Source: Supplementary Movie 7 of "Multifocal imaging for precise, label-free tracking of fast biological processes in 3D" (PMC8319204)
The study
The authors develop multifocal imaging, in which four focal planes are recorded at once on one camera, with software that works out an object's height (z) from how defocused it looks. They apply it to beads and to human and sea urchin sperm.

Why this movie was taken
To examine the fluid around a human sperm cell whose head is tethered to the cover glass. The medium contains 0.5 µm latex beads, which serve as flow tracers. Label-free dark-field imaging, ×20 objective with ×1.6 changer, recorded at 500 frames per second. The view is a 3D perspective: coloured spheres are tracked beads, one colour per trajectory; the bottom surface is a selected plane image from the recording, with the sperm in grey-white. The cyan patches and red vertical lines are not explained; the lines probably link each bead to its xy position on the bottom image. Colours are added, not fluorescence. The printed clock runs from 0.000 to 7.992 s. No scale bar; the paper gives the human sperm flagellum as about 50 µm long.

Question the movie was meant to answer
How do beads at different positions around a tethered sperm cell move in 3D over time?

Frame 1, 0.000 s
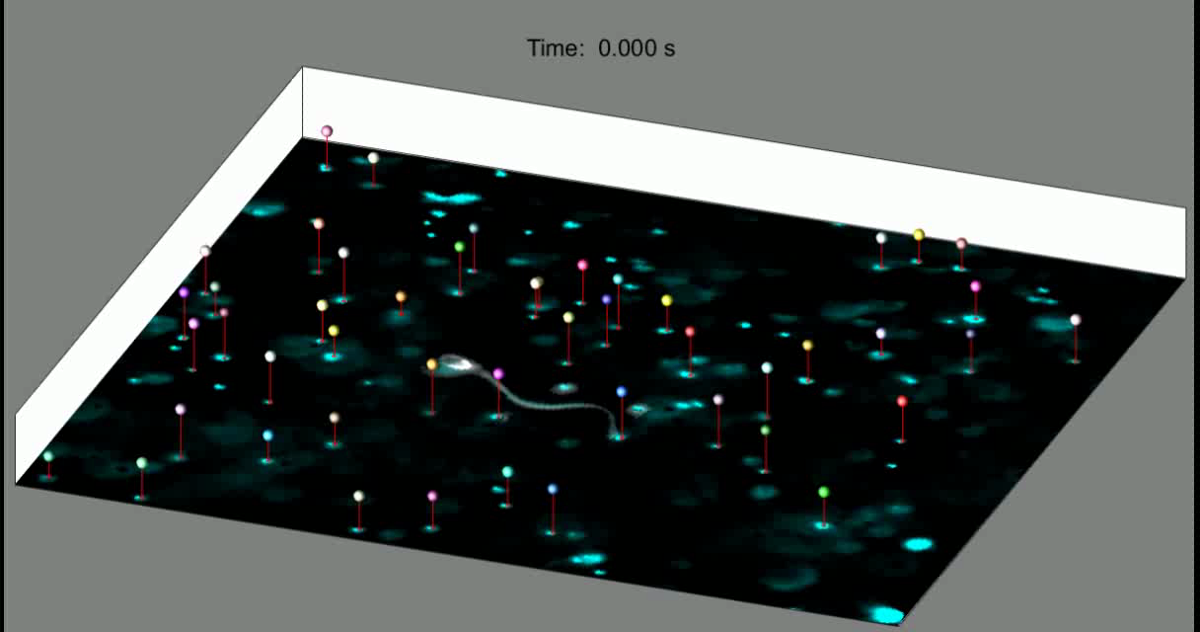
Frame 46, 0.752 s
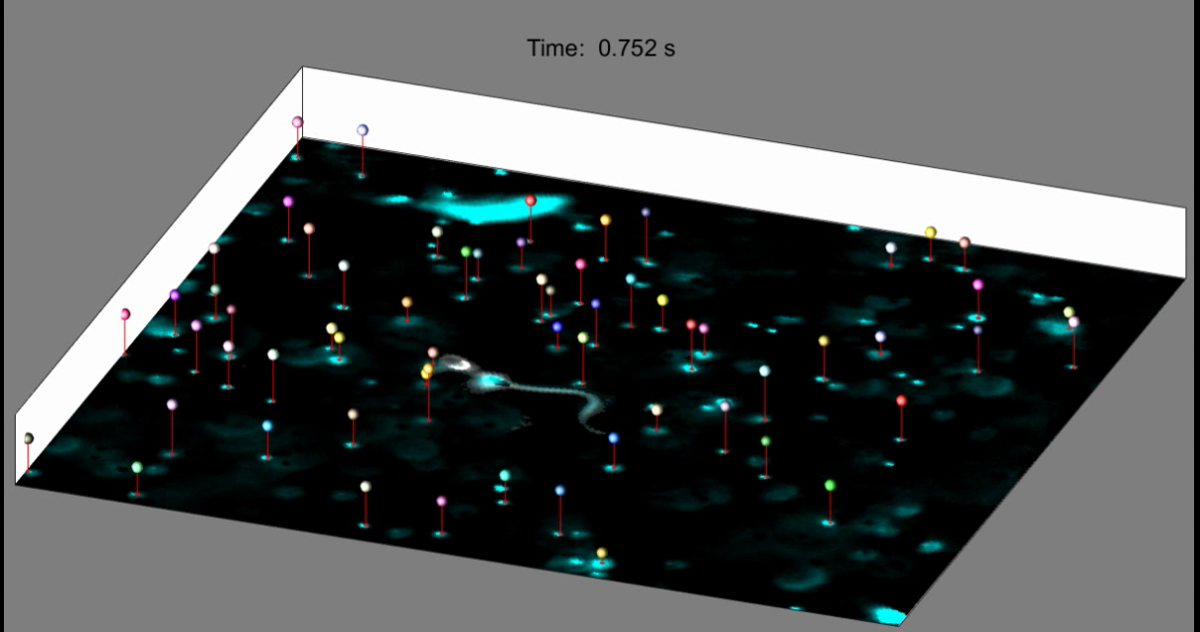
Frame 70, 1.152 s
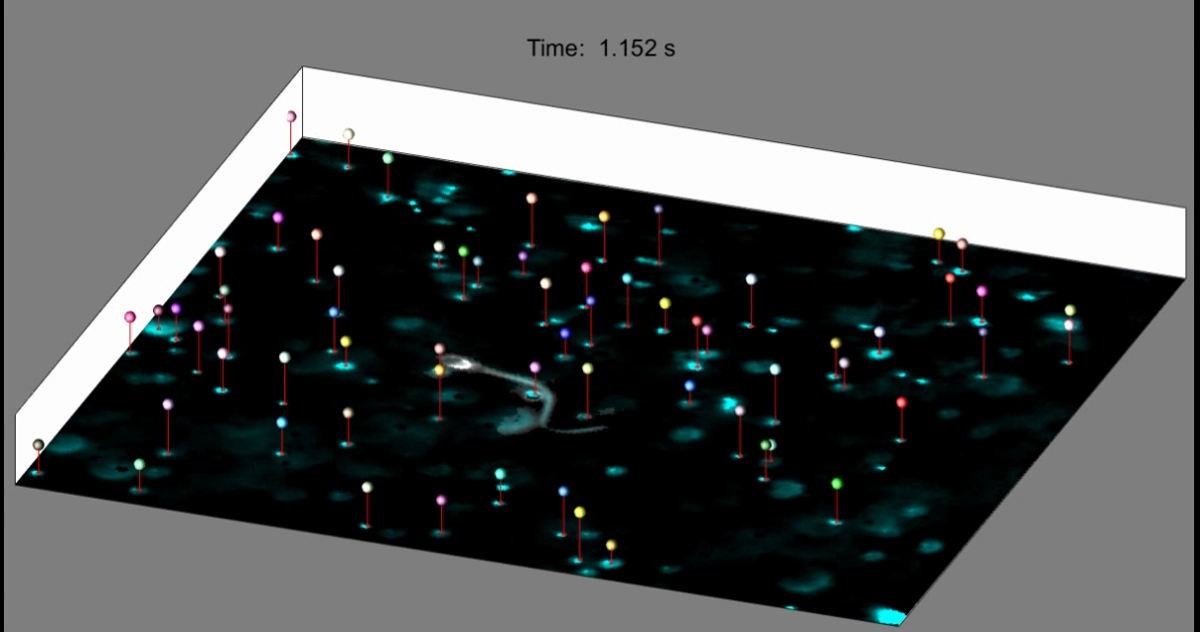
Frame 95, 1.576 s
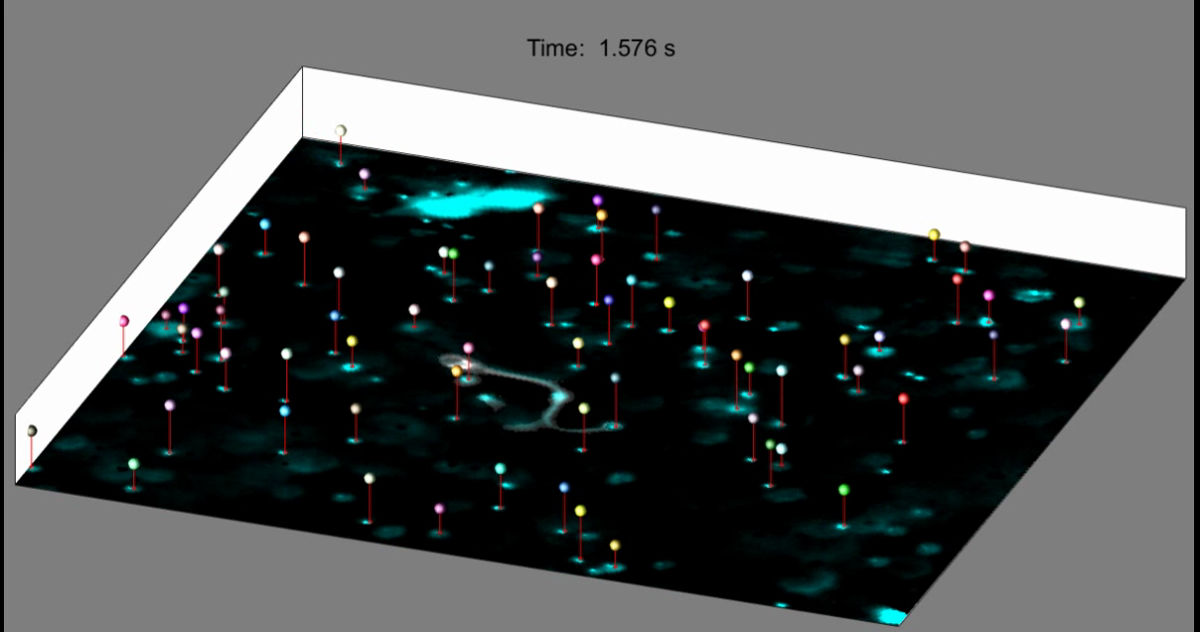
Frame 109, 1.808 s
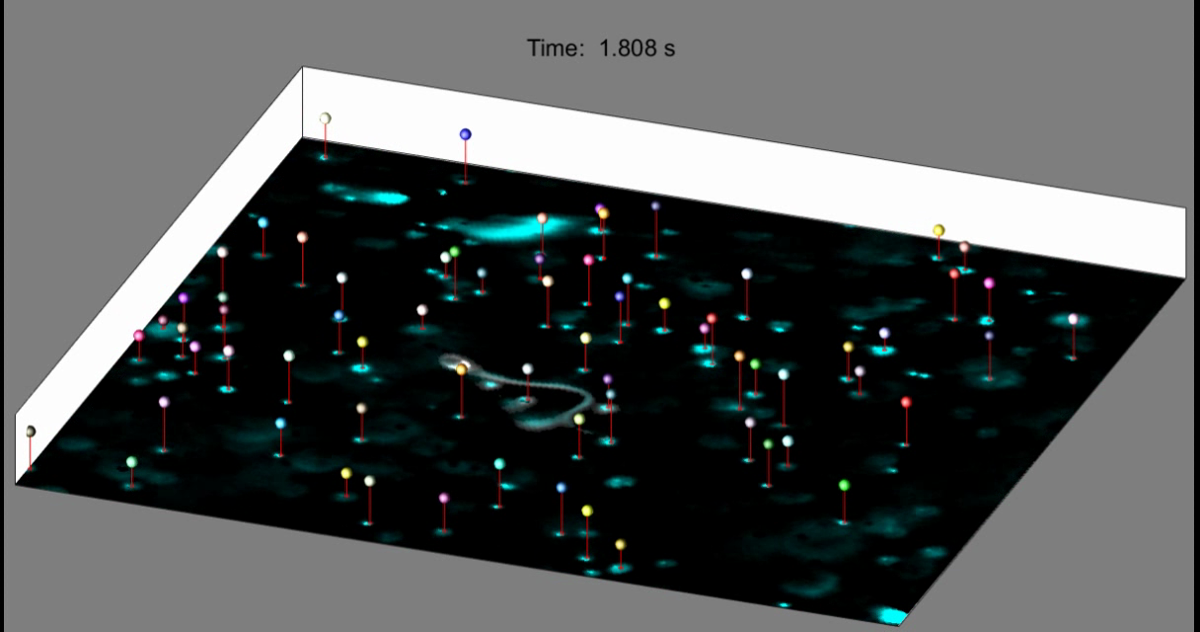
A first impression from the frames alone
The tallest beads look sharpest, so the sperm may not lie at the floor of the plotted z axis. Across the sheets, beads on long lines tend to stand over small sharp spots, while beads on short lines stand over broad halos or rings. The flagellum is crisp in that same plane. If focus is the height cue, the displayed plane is focused near the long-line heights, and the sperm may lie nearer those beads than the floor suggests. Long lines also reach a similar maximum length, which could be a wall, a tracking limit or a calibration edge. Readings such as 'sinks toward the glass' or 'too high to feel the cell' depend on this zero and sign. Brightness and contrast saturation could contribute, so this is a question rather than a correction.

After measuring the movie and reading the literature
Sperm picture marks the floor, not its height
In this 3D movie of one tethered sperm, the sperm picture on the floor is only a backdrop: beads drawn several micrometres up look sharpest and, near the cell, shake most, so the cell probably lies up there rather than on the floor.

First, what could not be done: the head's z, the glass z and the identity of the displayed plane are not in the rendering, so sperm height is inferred for one cell in one movie.

The movie invites the viewer to read the picture on the floor as the place where the sperm is, and each red line as a bead's height above it. The first reader doubted this because long-line beads stood over sharp spots. The observation holds. There is no perspective, so line lengths compare directly. Spot width falls with line length in 80 of 80 sampled frames (4,346 feet, rho -0.46; -0.44 without saturated or faint spots) and across 312 tracks (rho -0.56). Within tracks it holds in 35 of 48. One correction: focus is best at about 6-9.5 µm on the plotted axis; the very tallest beads are dimmer and wider. The paper's calibration predicts this for a single plane (Fig. 2).

The flagellum in that picture is closer in width to high beads than to low ones in 45 of 60 frames, and narrower than low beads in 51 of 60. It is also wider than high beads in 51 of 60, so it is near focus rather than exactly in it.

A cue that does not use focus agrees. Beads 4-15 µm from the flagellum shake more the higher they are drawn (partial rho 0.44, p 0.0008, 63 tracks), most at 7.5-9 µm, though only 6 tracks are there. There is no trend at 15-60 µm. Against this, windows holding only the nearest beads were not significant (p 0.06-0.24), the farthest beads showed a weak trend (p 0.045), and a fit for sperm height ran to its bound.

The paper points the same way without saying so. Its legend says trajectories were projected onto an image, its z arrow points down from the top, and in 6 of 6 magnified trajectories the end nearest the flagellum lies about 12-14.5 µm above the floor (read by eye). Methods estimate the glass from 114 nonmoving beads.

Beads pile up at a ceiling near 10 µm, where vertical mobility drops. This may be the cover glass or a calibration edge; I cannot tell.

Measured: the focus-height relation, flagellum width, shaking. Inferred: micrometres, sperm height. Untested: glass at the ceiling. This is a caution about reading one display, not new biology.

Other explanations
1. Saturation or brightness makes tall beads look sharp (0.05). Against: -0.44 without saturated and faint spots; the brightest beads are mid-height.

2. Sperm and beads shown from different planes (0.1). For: a separate grey patch is drawn around the sperm; R-G correlation there is 0.75-0.79. Against: the same flagellum and the same bead halos appear in both layers; the legend says one 'selected plane image'. The shaking result does not depend on it.

3. The floor is the glass and the sperm lies on it (0.07). Against: defocused beads at the floor, weaker shaking of low beads near the cell, near-flagellum ends 12-14.5 µm up in the paper's plots. For: nearest-bead windows not significant.

4. The ~10 µm ceiling is a calibration or fitting edge, not glass (0.45). For: apparent z mobility falls far more than lateral; plane 1's radius curve is flat near z -5. Against: ceiling beads stay narrow. Glass at the ceiling: 0.5. Undecided, and the cause is untested.

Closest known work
PMC8319204 (opened), nearest: same experiment, with defocus calibration, projection wording, downward z arrow and glass estimate. Left over here: a check within Movie 7 that the floor is not the sperm's height, which the passages I read do not state.
PMC5680276 (opened): same kind of chamber, objective and head tethering; beat plane stays parallel to the surface; no tracer beads in the passages read.
PMC4667638 (abstract only): sperm within 1 µm of a surface; different method and question.
PMC8249298 (abstract only): holographic 3D flagellum; its abstract mentions no tracer beads.
Searches in checks gave nothing closer.

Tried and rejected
Sperm height from shaking against 3D distance: ran to the search bound. Nearest-bead windows alone: not significant. Fast-mover ranking: mostly far from the cell, likely linking errors. Absolute diffusion: inflated. Wall versus calibration edge: not separable here. Flagellum points >39 µm from the head (FWHM 1.33, peak >210): likely lines or beads, excluded. Short lines may include cut lines. Distance windows were chosen after seeing the data.

